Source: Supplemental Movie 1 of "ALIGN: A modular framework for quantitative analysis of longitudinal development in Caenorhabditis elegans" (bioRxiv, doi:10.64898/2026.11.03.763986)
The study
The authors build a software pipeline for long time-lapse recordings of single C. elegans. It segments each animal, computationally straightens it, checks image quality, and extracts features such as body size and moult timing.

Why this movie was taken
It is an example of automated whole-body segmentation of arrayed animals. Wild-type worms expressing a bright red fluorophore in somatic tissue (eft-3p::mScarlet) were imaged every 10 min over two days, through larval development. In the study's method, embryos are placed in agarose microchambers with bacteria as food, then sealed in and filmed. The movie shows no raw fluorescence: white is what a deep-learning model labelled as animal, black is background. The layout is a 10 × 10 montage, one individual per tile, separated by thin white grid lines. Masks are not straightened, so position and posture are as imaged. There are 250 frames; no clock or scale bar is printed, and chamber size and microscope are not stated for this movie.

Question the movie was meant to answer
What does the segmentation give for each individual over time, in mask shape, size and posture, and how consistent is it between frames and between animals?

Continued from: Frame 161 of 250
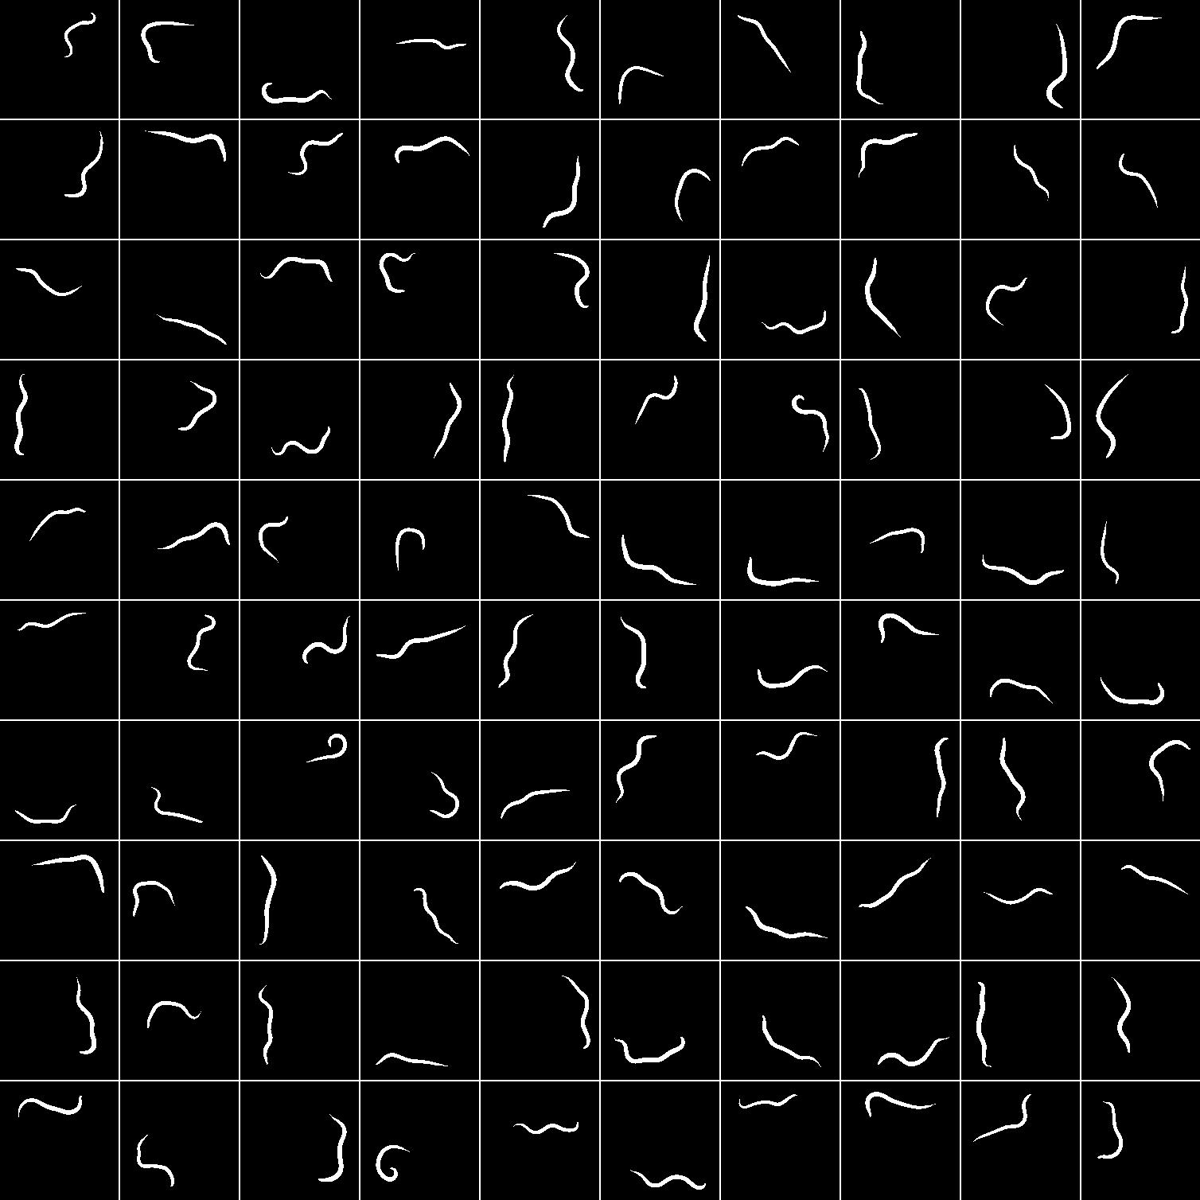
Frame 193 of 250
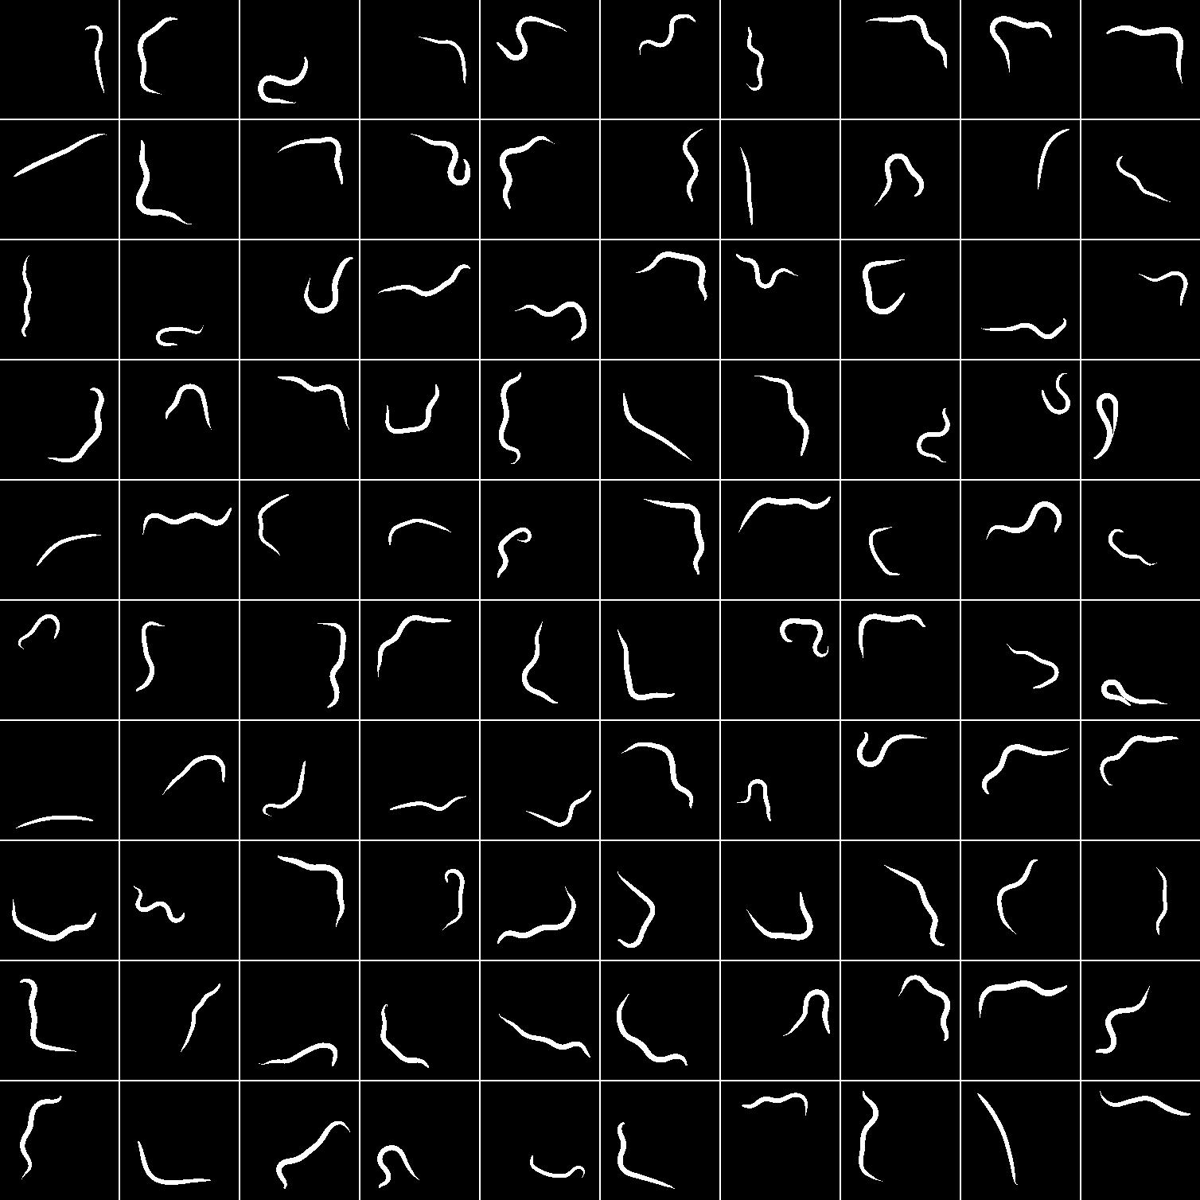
Most larvae pass a third growth pause and resume growing between 26.7 and 32 h, which probably takes them through the L3–L4 moult. The pause comes about 27–28 h after hatching, when they shift only about a third as far between views as usual, and rapid enlargement follows. In the second animal of the second row and the third of the eighth, the body path is now roughly a quarter longer and the midbody clearly thicker, so tissue volume has probably risen by well over half. Three pauses mark most animals as L4, although temperature is not given and no cuticle is seen. The 8.5 and 6.8 h between pauses resemble the L2 and L3 lengths of larvae at 25 °C (PMC9170734).

Larger bodies now fit their chambers less freely: several bend at nearly a right angle close to a tile corner, probably because a crawling worm must turn along the walls. Loops in the fourth and sixth rows show that body-wall muscle can still fold the body onto itself.

Thin animals persist beside stout ones, notably in the fifth row. Their area is about half as large, and most reach only their second pause now, at about 29 h of age. All 100 animals retain a mask.

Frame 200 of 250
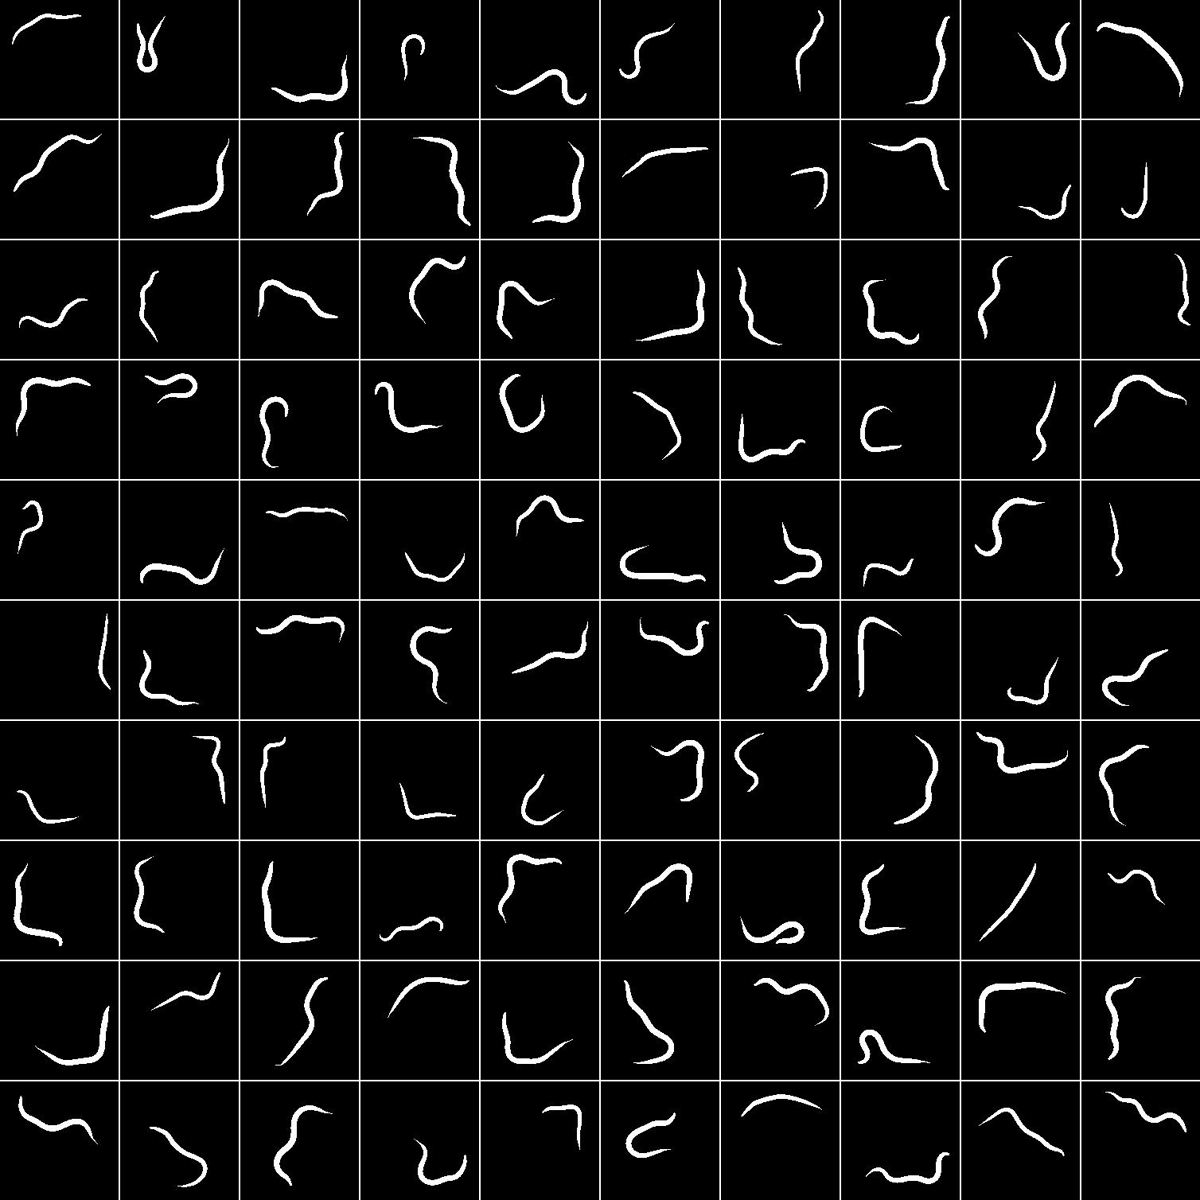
The larvae keep growing over these 70 minutes, to about 33.2 h: body area rises by about 11%, or roughly 5% in length, although changing posture hides this in any single animal viewed by eye. The stout animals are probably in early L4, where feeding adds tissue quickly.

Most larvae redraw their whole posture and place every 10 minutes, so body-wall muscle is active nearly everywhere. The seventh animal of the second row is an exception: it lies almost straight along one wall from 32 h to about 32.7 h, then turns and leaves. The ninth animal of the eighth row is also straight and nearly stationary over the last 20 minutes.

Neither of these two enlarges while the rest do. A stalled body together with a relaxed, straight posture fits moulting sleep, when feeding also stops. For age and size, the thin second-row animal is probably at its second moult, and the late-hatched eighth-row animal at its third. The masks show neither pumping nor cuticle, so this remains an inference. Such pauses are individual, as expected from staggered hatching and unequal growth.

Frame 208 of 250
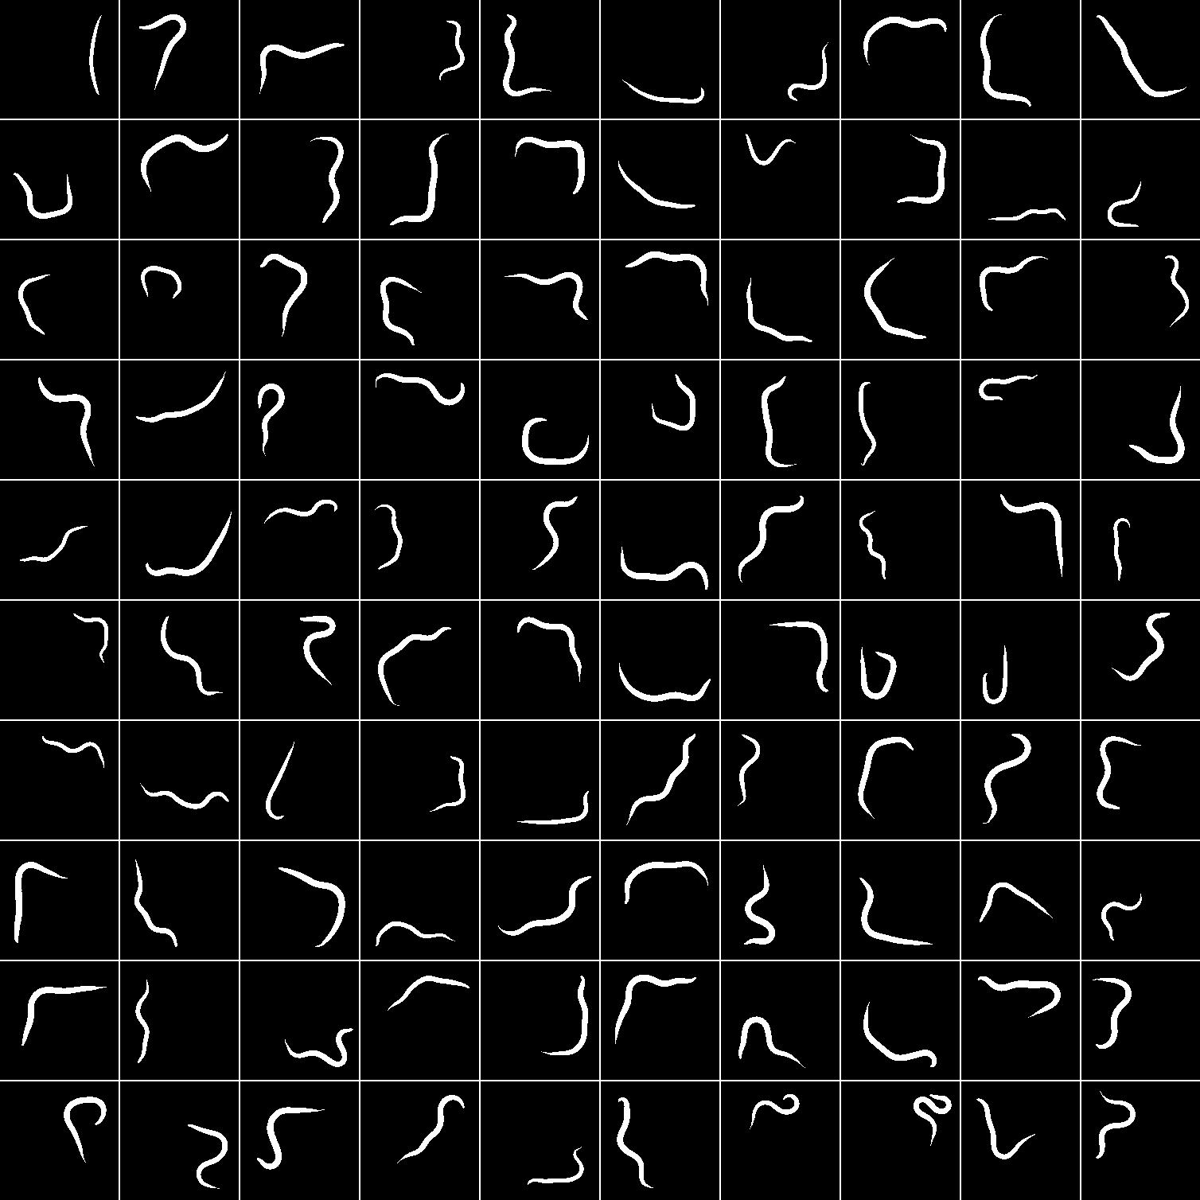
Most larvae are still crawling actively over these 80 minutes, to about 34.5 h, and growing: body area rises by about 12%. Nearly every body is redrawn between views, so body-wall muscle and its motor circuit are working almost throughout the population.

The first animal of the first row is different. It was moving at about 33.3 h, then settled along one wall and has stayed almost straight there since about 33.7 h, bending only slightly. It has also stopped enlarging. Those 50 minutes of quiet during a growth stall make it a good candidate for moulting sleep, which in other work lasts about two hours. It is one of the thin, slow growers and about 29 h past hatching, so this is probably its second moult.

The eighth-row animal suspected earlier bent, moved and enlarged by about a tenth within an hour. A growth restart on waking is what the end of a moult should look like, so sleep is now the better reading of its pause.

The eighth animal of the tenth row has folded into several tight loops. Its mask keeps the gaps, but self-contact would make length hard to measure.

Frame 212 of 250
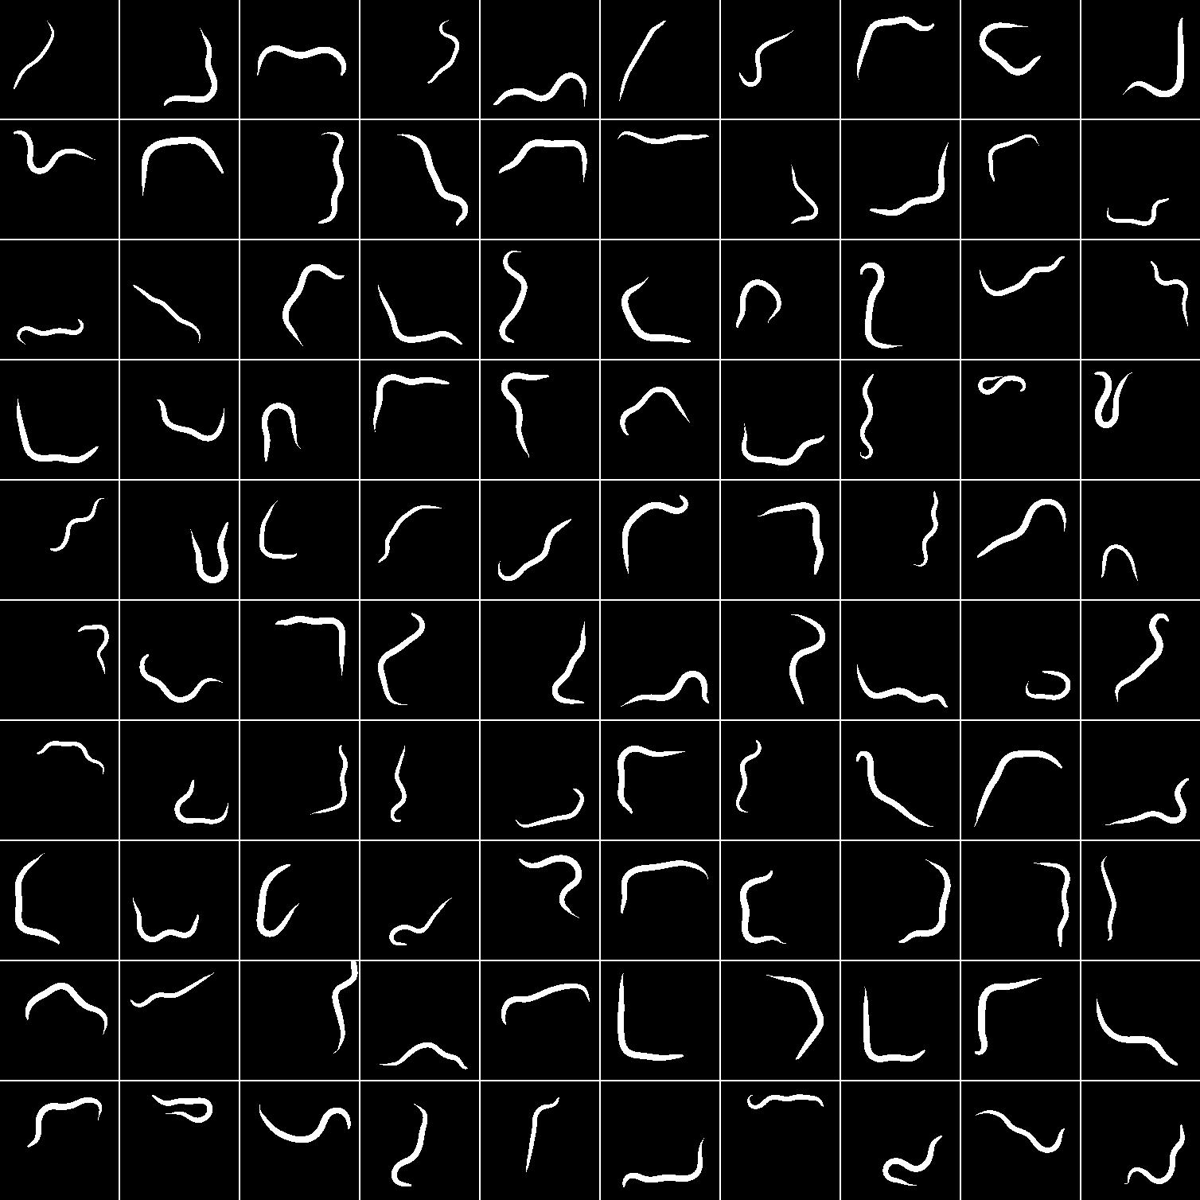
The larvae remain active crawlers over these 40 minutes, to about 35.2 h, and body area rises by a further 5%, as expected while feeding continues. The first animal of the first row ended its long rest: it bent by about 34.7 h, then left the wall and took a new place at each view. Its straight spell lasted about an hour, but its body still has not enlarged. Lethargus includes alternating bouts of stillness and motion (PMC4099128), so it may be moving within a moult that is not yet over, although the masks show neither pumping nor cuticle.

Other pauses are short and individual. The seventh animal of the fifth row held nearly the same S-shaped place for 30 minutes before moving, while the first of the eighth row has kept to one wall for a similar time. Both kept enlarging, which favours feeding in place over sleep.

Tight folding is also quickly reversible. The looped tenth-row animal opened within 10 minutes, and the sixth of the fifth row was a compact knot in only one view, so body-wall muscle probably makes these coils during turns.

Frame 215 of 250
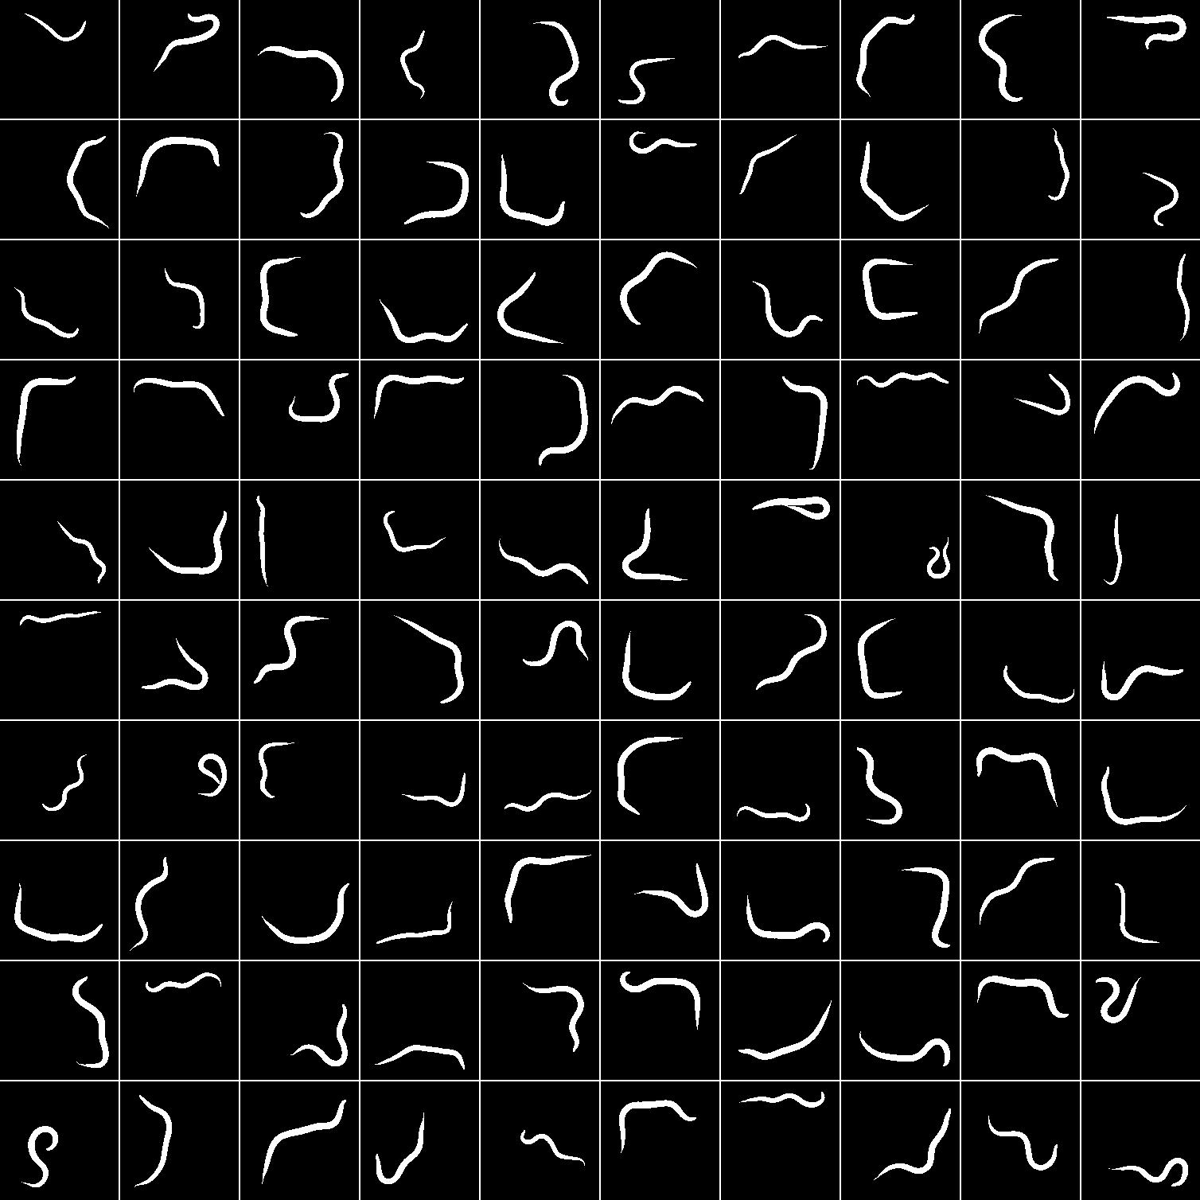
Most larvae are still crawling over these 30 minutes, to about 35.7 h, and body area rises by about 3.5%, too little to see in one animal but steady across the population. Body-wall muscle has redrawn nearly every body between views, so there is no shared pause.

A few animals stay put instead. The fourth animal of the third row keeps the same bent body in one corner throughout, and the third of the second row stays on one wall, yet both shift their ends slightly. Both are still enlarging, and a moulting larva should not. In other work, well-fed worms alternate roaming with dwelling, feeding while making small local movements, and that fits these two better than moulting sleep. The masks show no pumping to confirm it.

Other pauses end in this interval. The eighth animal of the fifth row held a wavy line for about 20 minutes, then coiled tightly within 10. The eighth-row animal that had kept to one wall has now swung round into the corner, so its stay was also brief.

